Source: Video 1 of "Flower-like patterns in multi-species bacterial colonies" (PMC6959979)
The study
The authors grow mixtures of two bacteria on soft nutrient agar and film the colonies, asking how species that differ in motility affect each other. Acinetobacter baylyi moves on soft surfaces by twitching; the Escherichia coli strain used is almost non-motile on agar. This A. baylyi is T6SS+, meaning it has a Type VI Secretion System that can kill E. coli on direct contact.

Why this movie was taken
It is the basic description of a mixed colony. A. baylyi and E. coli were mixed at a 1:10 density ratio, and the mixture was inoculated (3 µl in the standard protocol) at the centre of a dish with 10 ml LB agar (0.5% agar) at 37 °C. It was imaged from above on a custom 'milliscope'. Single greyscale panel, apparently bright-field (the channel is not stated in the caption or printed). E. coli carries mTFP; the authors use bright-field brightness at the colony edge as a proxy for E. coli concentration. The printed clock runs from 0 to 1420 min. No scale bar; the standard dish is 8.5 cm wide.

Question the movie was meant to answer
How do the size, outline and internal appearance of a mixed colony change over about a day?

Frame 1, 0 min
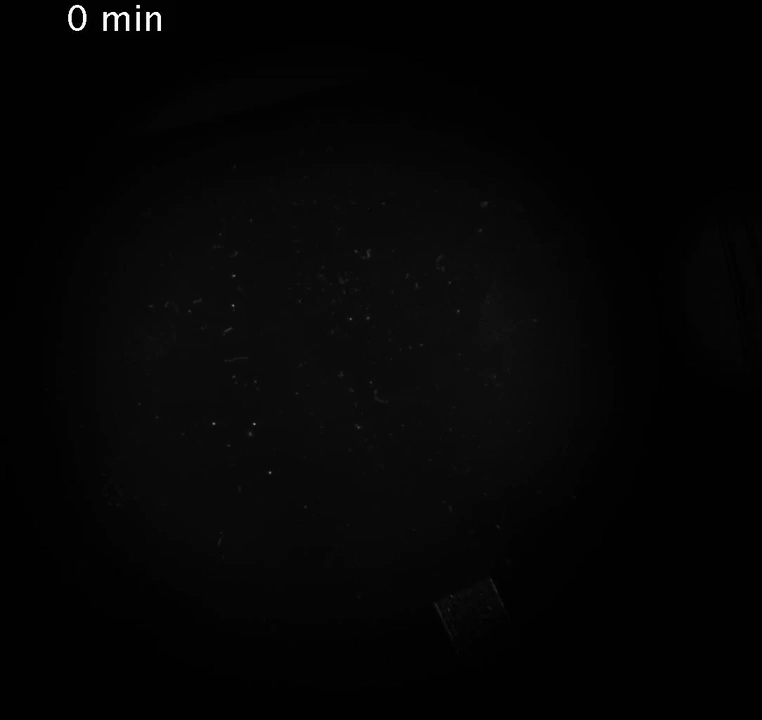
Two bacteria with opposite lifestyles share one drop on soft, nutrient-rich agar. *A. baylyi* moves by twitching: in bacteria generally, type IV pili extend, grip the surface and retract, dragging cells outward. It also carries a T6SS, a contractile, spear-like machine that injects toxic effectors into cells it touches. *E. coli* barely moves on this agar, but it starts with ten times as many cells and, as is known from other work, divides fast in LB at 37 °C. Growth, killing and motility therefore compete. Killing acts only where the species touch, so it should weaken once they sort into single-species patches; *E. coli* can spread far only if growth pushes it or the moving *A. baylyi* carry it. The movie tests how this balance shapes the colony's size, outline and interior.

At 0 min the community is a sparse inoculum, too thin to scatter detectable light: even strongly brightened, the agar shows no disc or edge at its centre. The scattered specks are too large to be single bacteria and are probably debris, so I would not read them as colonies. Neither species' position nor any killing can be seen yet; a dense, light-scattering population has still to grow.

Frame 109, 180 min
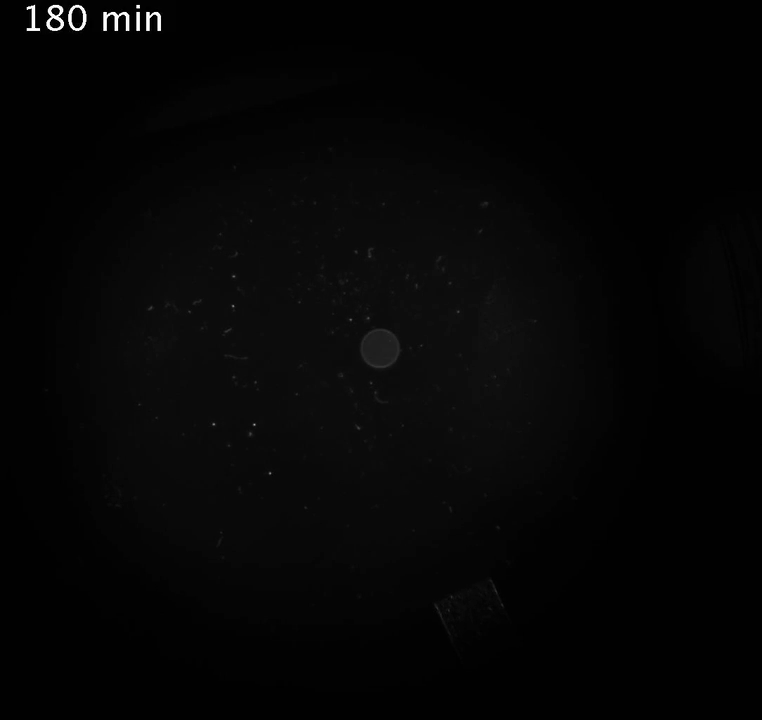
The mixed community is multiplying in place: its biomass climbs steeply while its territory stays fixed. A faint disc emerges at about 60 min, is clear by 90 min and then brightens ever faster, the largest gain coming between 150 and 180 min. Such acceleration fits exponential division on fresh LB, as each doubling adds more light-scattering cells. *E. coli*, with its tenfold head start, probably supplies most of them, though brightness alone cannot separate the species. T6SS killing may already be under way where cells touch, but it is not preventing net growth.

The disc keeps a smooth, circular outline and almost the same diameter, so it probably still marks the original drop. *A. baylyi* twitching has not yet moved the edge measurably. The rim becomes denser than the interior, probably because drying left more cells there or because edge cells draw nutrients from the surrounding agar. The scattered specks have not grown, which supports reading them as debris.

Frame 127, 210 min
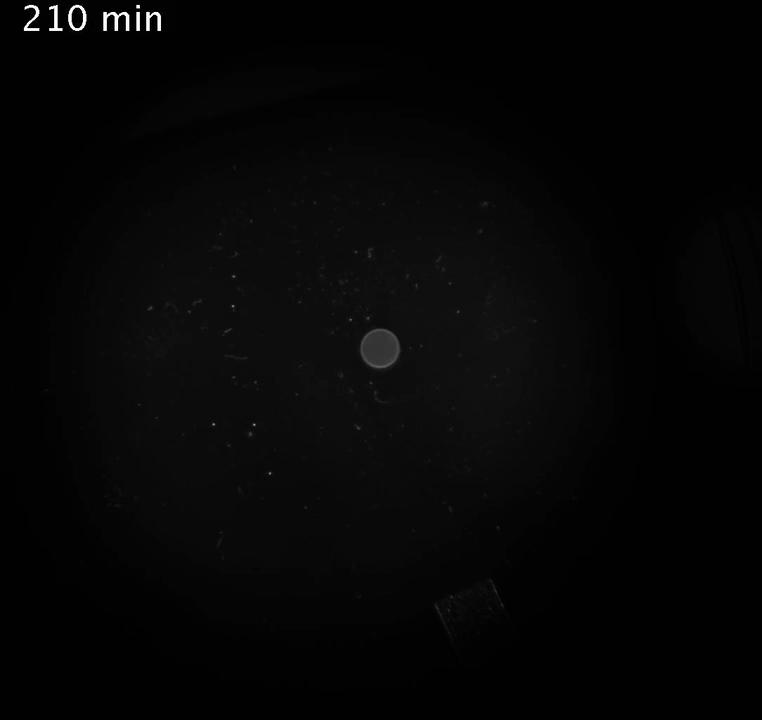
The mixed community is still filling its original footprint rather than spreading. Biomass keeps rising, and the disc scatters markedly more light at 210 min than at 180 min, both in its interior and at its rim. Growth therefore still outpaces any loss of cells, and nutrients are probably not yet limiting overall. The rim stays denser than the interior, as before.

The outline remains smooth and circular. The disc widens by a barely detectable amount at most, and glare from a brighter edge could account for that. *A. baylyi* twitching has therefore produced no visible advance, probably because this minority species has not yet built up enough cells at the edge, though pili activity itself is invisible here.

The crowding should matter for killing: as cells pack together, T6SS-armed *A. baylyi* touch more *E. coli* neighbours. Such killing could be shifting the species ratio now, but total brightness would hide it while both populations grow and dead cells may still scatter light.

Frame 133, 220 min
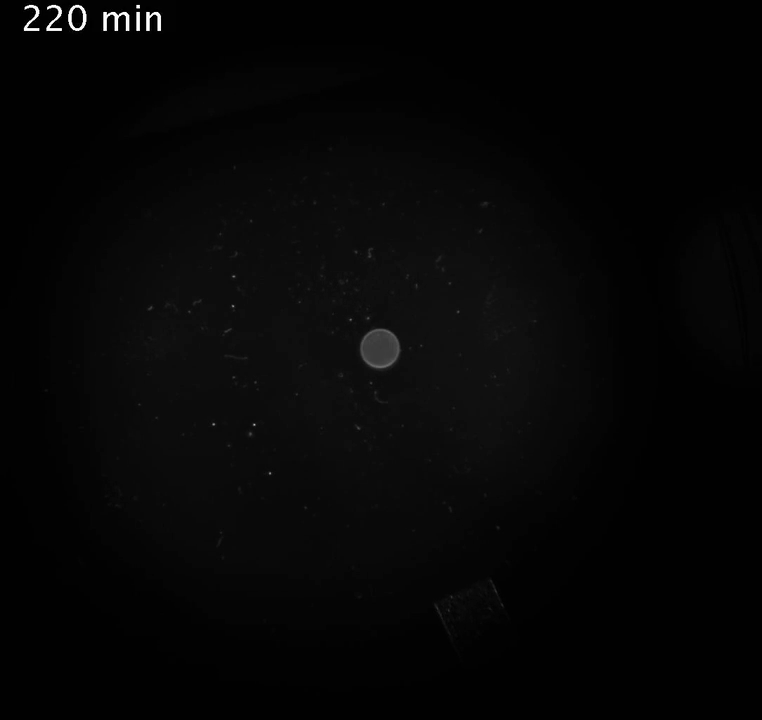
The mixed community is still growing strongly inside its original footprint. In these 10 minutes its light scattering above the agar rises by about 15-20%, in the interior and the rim alike, while the smooth circular edge has not measurably moved. *A. baylyi* twitching has therefore still not carried the front outward, and the rim remains denser than the centre.

The gain is a little smaller than the roughly 25% of the 10 minutes before. In other work, *E. coli* in rich medium at 37 °C doubles in about 20 to 30 minutes, so unrestrained growth should have raised cell number by roughly a quarter to a half. Net growth may be starting to slow as crowded cells deplete local nutrients and oxygen, or as T6SS killing removes more *E. coli*. A dense layer may also stop scattering light in proportion to cell number, so one short interval cannot separate these explanations.

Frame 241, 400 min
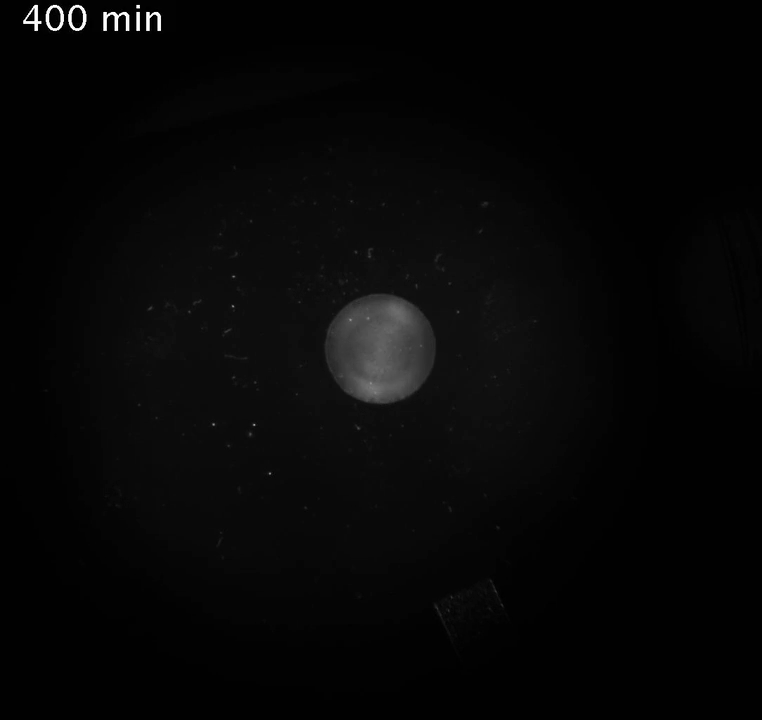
The mixed community has switched from filling the drop to expanding across the agar. The front starts to creep between 230 and 240 min, reaches full speed by about 270 min and then eases only slightly, so by 400 min the colony is almost three times as wide and covers about 7.5 times the area. *A. baylyi* twitching probably drives this, once enough cells had built up; non-motile *E. coli* colonies in general spread far more slowly. The near-steady radial speed suggests that an active band at the edge sets the pace.

As the front starts moving, the dense rim fades and brightness per area stalls and dips by about 10%, recovering by about 330 min, so for a while cells probably spread out about as fast as they multiply. Total scattering now doubles in roughly an hour instead of half an hour, which fits slower net growth, whether from crowding, nutrient loss or T6SS killing; a dense layer's weaker optical response could contribute. The newest band is dimmer, hence probably thinner, than the interior, although the bright patches may partly reflect lighting on a domed surface.

The nearly circular outline suggests an evenly advancing front. *E. coli* may be carried or pushed along, but its position and any killing remain invisible.

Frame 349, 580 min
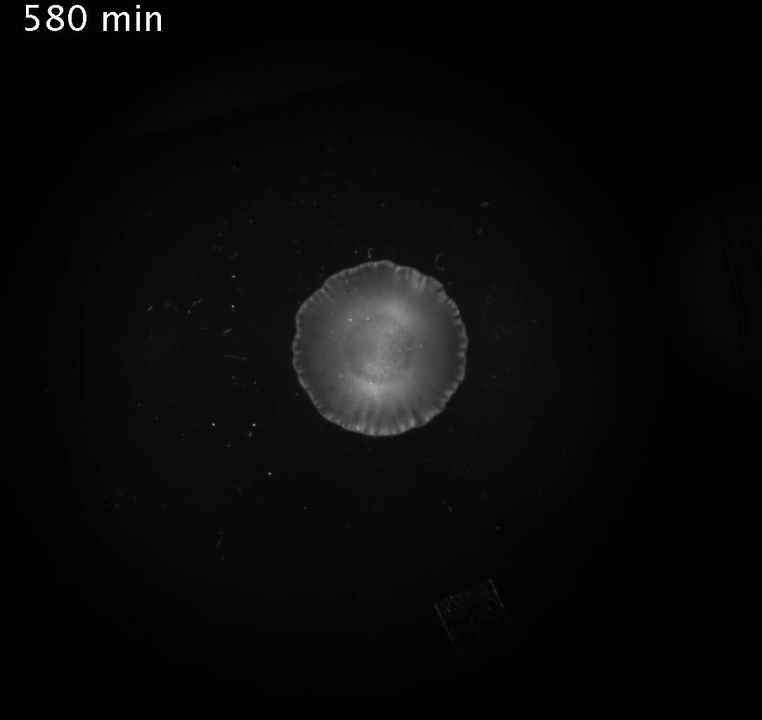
The mixed community keeps spreading, but its front slows and loses its uniformity. The radial speed falls by about a fifth between 400 and 580 min, although the colony still covers about 2.5 times its 400 min area by the end. A thin bright rim appears at about 430 to 450 min and breaks into beads. Shallow dents follow from about 460 to 490 min, then deepen into a scalloped margin, with radial streaks running inward behind parts of it. Some edge segments must therefore be advancing slightly slower than their neighbours, and the streaks probably record these differences as the front moves on.

If edge brightness reports *E. coli*, as the authors assume, survivors of T6SS killing are probably being carried outward by twitching *A. baylyi* and accumulating at the front. The order fits this: the rim fills first, the front slows as it does so, and patches rich in poorly motile cells could then hold it back locally, amplifying small irregularities. Nutrient depletion or drying agar could slow the front too, and light catching a ridged edge or mechanical buckling could contribute to the pattern; this view cannot separate the species or show killing.

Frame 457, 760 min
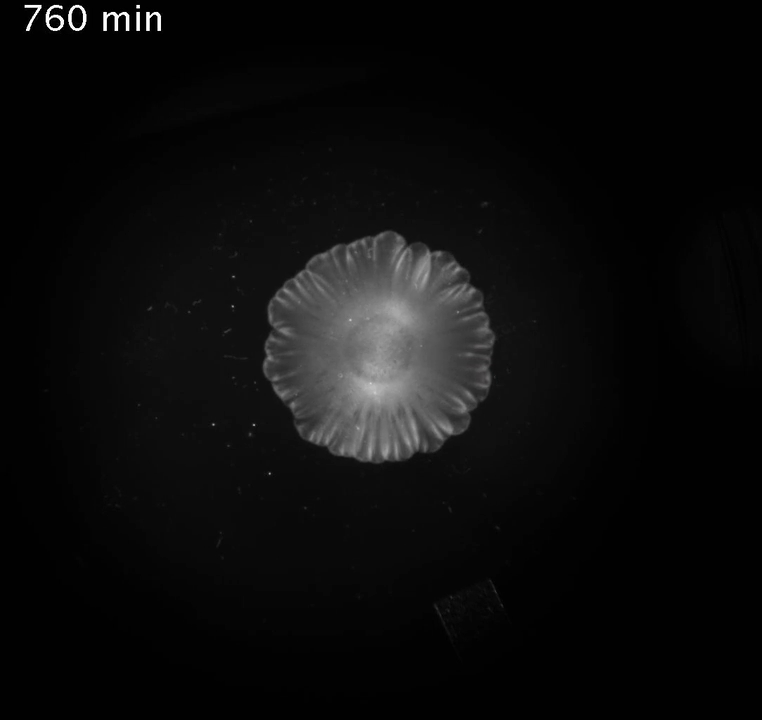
The mixed community's small edge irregularities are now growing into petals. Its front has settled to a nearly constant radial speed, about a quarter below that near 400 min, enlarging the area about 1.7-fold, while the dents lag progressively behind the bulges beside them and sharpen into clefts. A few scallops widen at their neighbours' expense, but the rim keeps about fifty dense beads, so the front is coarsening only locally as yet.

Dense radial streaks lengthen as the front advances, many of them running inward from clefts. This supports my idea that streaks record the paths of slow edge segments. If brightness reports *E. coli*, this poorly motile species is probably concentrating at the clefts and being left behind as streaks, while *A. baylyi* twitching drives the bulges onward. Local drag would then reinforce itself, but buckling of a compressed edge layer could also make petals, and folds would scatter more light.

The central pattern barely changes, so the reshaping occurs mainly at the margin. If *E. coli* does occupy these streaks, T6SS killing has not eliminated it.

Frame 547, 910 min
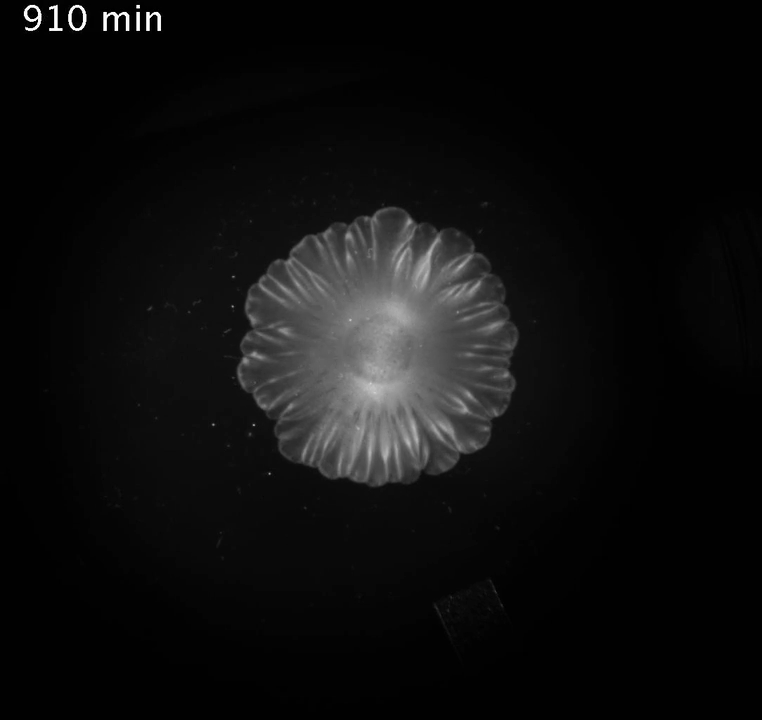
The mixed community is now building broad petals from its once finely scalloped front. Its mean radius still grows at about the same rate, enlarging the area almost 1.5-fold by 910 min, so *A. baylyi* twitching at the edge is probably not yet limited by nutrients. Leading bulges widen as they advance, while some smaller lobes between them are squeezed or left behind and the clefts deepen.

Older dense streaks stay almost in place as new lengths form at their outer ends. This strengthens the idea that the front writes the pattern, and it argues against the whole colony stretching outward. Some streaks also narrow and sharpen, so cells behind the front may still rearrange, grow or fold locally.

The new petals are dimmer than the streaks bordering them. If brightness reports *E. coli*, petals are probably richer in *A. baylyi*, and *E. coli* persists in the streaks, where T6SS contact would be confined largely to their boundaries. Differences in thickness could produce the same contrast.

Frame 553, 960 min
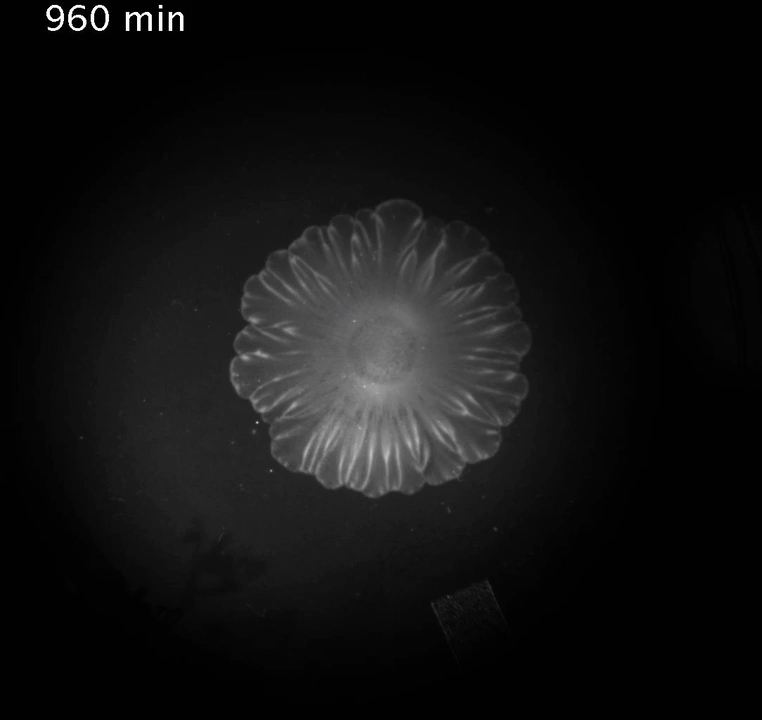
The mixed community keeps advancing at its front without slowing: its diameter grows by roughly 7% in 50 minutes, adding about 15% to its area. The radial speed is at least that of the previous interval, so twitching *A. baylyi* at the edge probably still have nutrients and wettable agar ahead of them. Broad petals extend while narrow lobes wedged between them fall further behind, as at the lower left margin. Streaks already laid down keep their positions and branching, so the front is still writing the pattern.

The colony's overall dimming should not be read as cell death or T6SS killing, because the surrounding agar brightens at the same time, which points to altered lighting or haze. The glowing patches around the centre also weaken, supporting an optical contribution to them. Petals remain dimmer than their bordering streaks, so that contrast probably reflects real differences in density, thickness or species, which this view cannot separate.

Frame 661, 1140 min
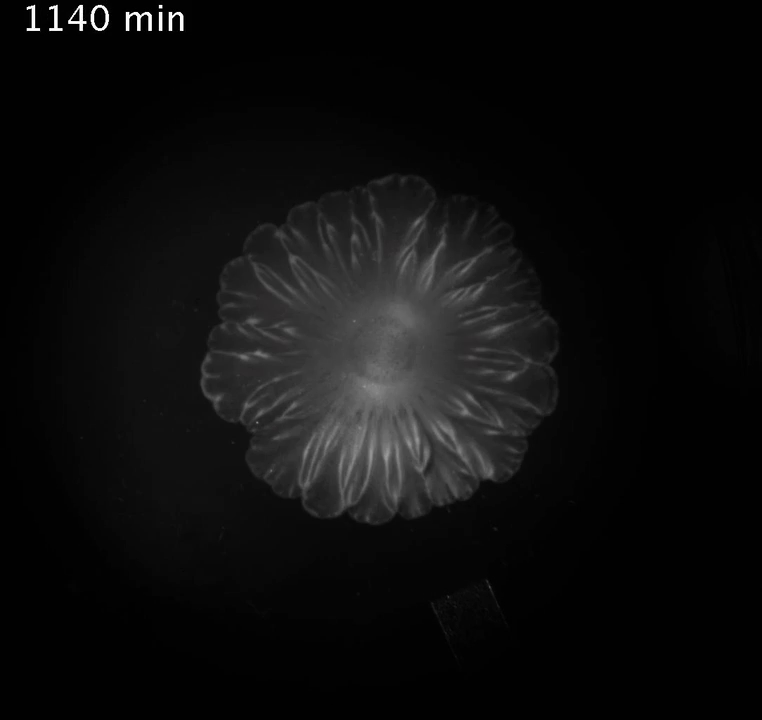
The mixed community keeps spreading at a nearly steady radial speed, enlarging its area about 1.4-fold, while its petals begin to subdivide. *A. baylyi* twitching therefore probably still drives the edge without strong nutrient limitation. Some broad petals that had smooth rims, such as the largest at the top, now carry small dents, with short streaks starting behind some of them. A petal may stay smooth only up to a certain width, after which new slow spots form and the original instability repeats at a smaller scale.

Elsewhere lobes are lost: along the lower margin, neighbouring streaks converge at clefts and close into loops around narrow lobes overtaken by wider neighbours. If brightness reports *E. coli*, survivors are probably being gathered into these seams as the flanking petals close in. Mechanical folding could also make bright seams.

Older streaks keep their positions, so new pattern still forms mainly at the front. Late dimming affects the agar as well, so it does not show killing.

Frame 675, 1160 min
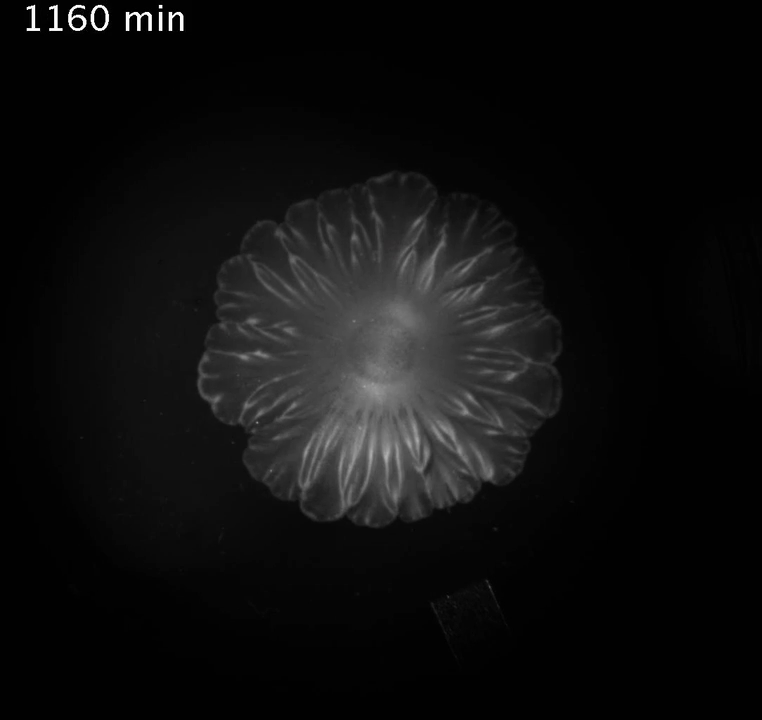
The mixed community keeps advancing at its margin at the same pace, with little new patterning in these 20 minutes. Its diameter grows by just under 2% and its area by roughly 3 to 4%, which matches the radial speed of the previous interval. *A. baylyi* at the edge are therefore probably still twitching onto fresh, usable agar, with no sign yet of the nutrient or moisture limits that would slow them.

Petals move outward all around the colony, while some deep clefts, such as the one at the lower left, hardly move. If those clefts are rich in poorly motile *E. coli*, as suggested earlier, they may be close to stalled, although a mechanical fold could be pinned in the same way. The large top petal keeps the shallow dents that began its subdivision.

The streaks and loops behind the front keep their shapes, so the older interior is nearly fixed on this timescale. Any T6SS killing along their boundaries is too slow or too local to redraw them visibly.

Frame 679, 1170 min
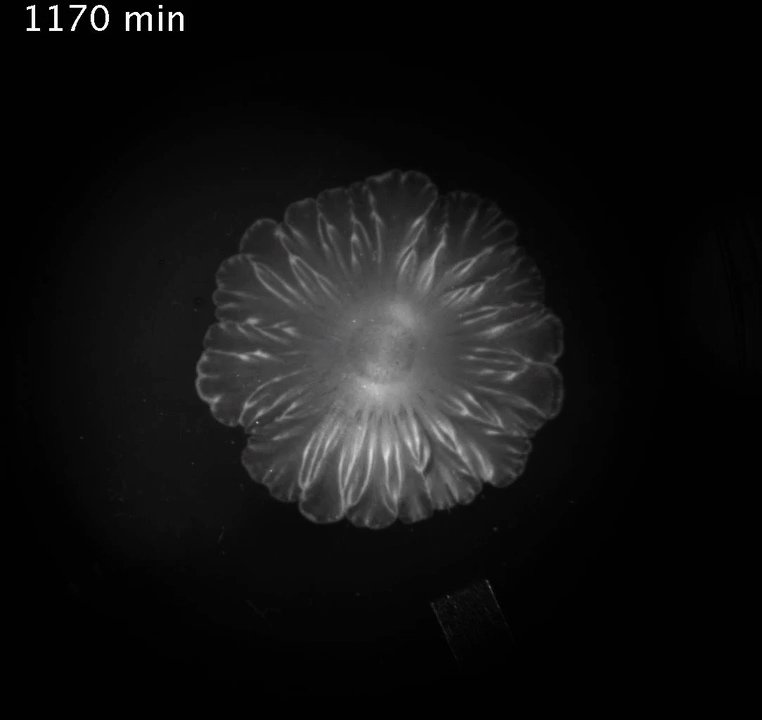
The mixed community simply continues its steady advance. The petals move outward by a barely resolvable step, widening the colony by roughly 1% in 10 minutes, in line with the preceding pace. *A. baylyi* at the edge are therefore probably still twitching onto usable agar. The streaks, loops and clefts keep their positions, and no new lobe or dent can be told apart from those already there.

The old centre and the streaks around it look brighter and crisper, but this is unlikely to be new biomass. The oldest, most crowded cells probably have the least nutrient left, and a rise this abrupt, spread across regions of different age without any change in their pattern, fits a change in lighting or clearing haze better than growth. It partly reverses the earlier dimming, which strengthens the view that the dimming was optical rather than a loss of cells to T6SS killing. Brightness can therefore be compared between neighbouring regions within a frame, but not reliably between these times.

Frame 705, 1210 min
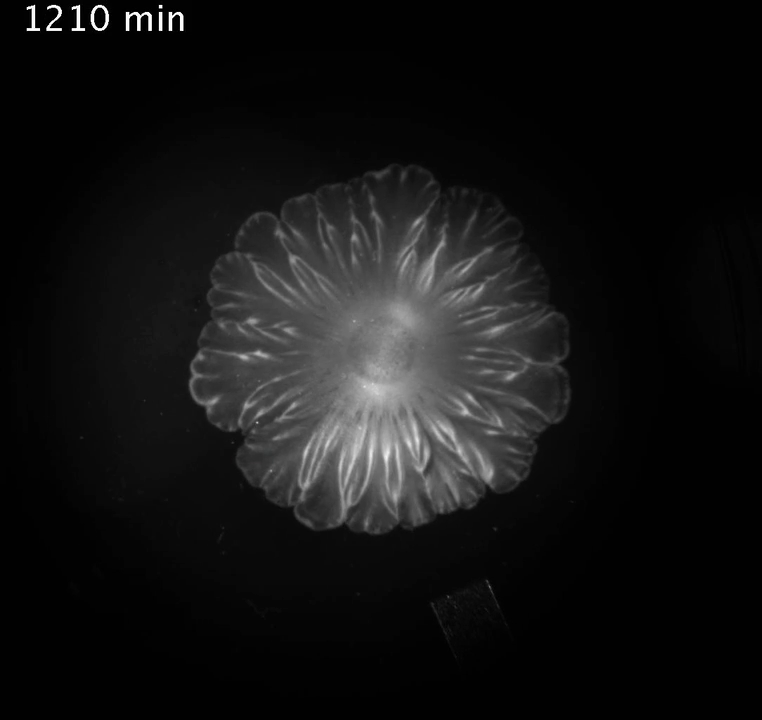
The mixed community keeps spreading at its long-held pace: the petals widen the colony by about 3% in 40 minutes, adding roughly 6 to 7% to its area. A radial speed this constant, despite a growing perimeter and an ageing centre, suggests that each edge segment is driven locally by *A. baylyi* twitching on fresh agar.

The dim petals keep a thin, denser rim as they move. If that brightness reports *E. coli*, some survivors are still carried at the front, where they could seed new slow spots as a widening petal stretches its edge. The top petal retains its small dents, consistent with this, though light bending at a raised margin could also outline petals.

The deep clefts, including the lower left one, advance less than the petals beside them, while older streaks and loops stay put. Only the outermost band is visibly remodelling, and any T6SS killing inside leaves no resolvable trace.

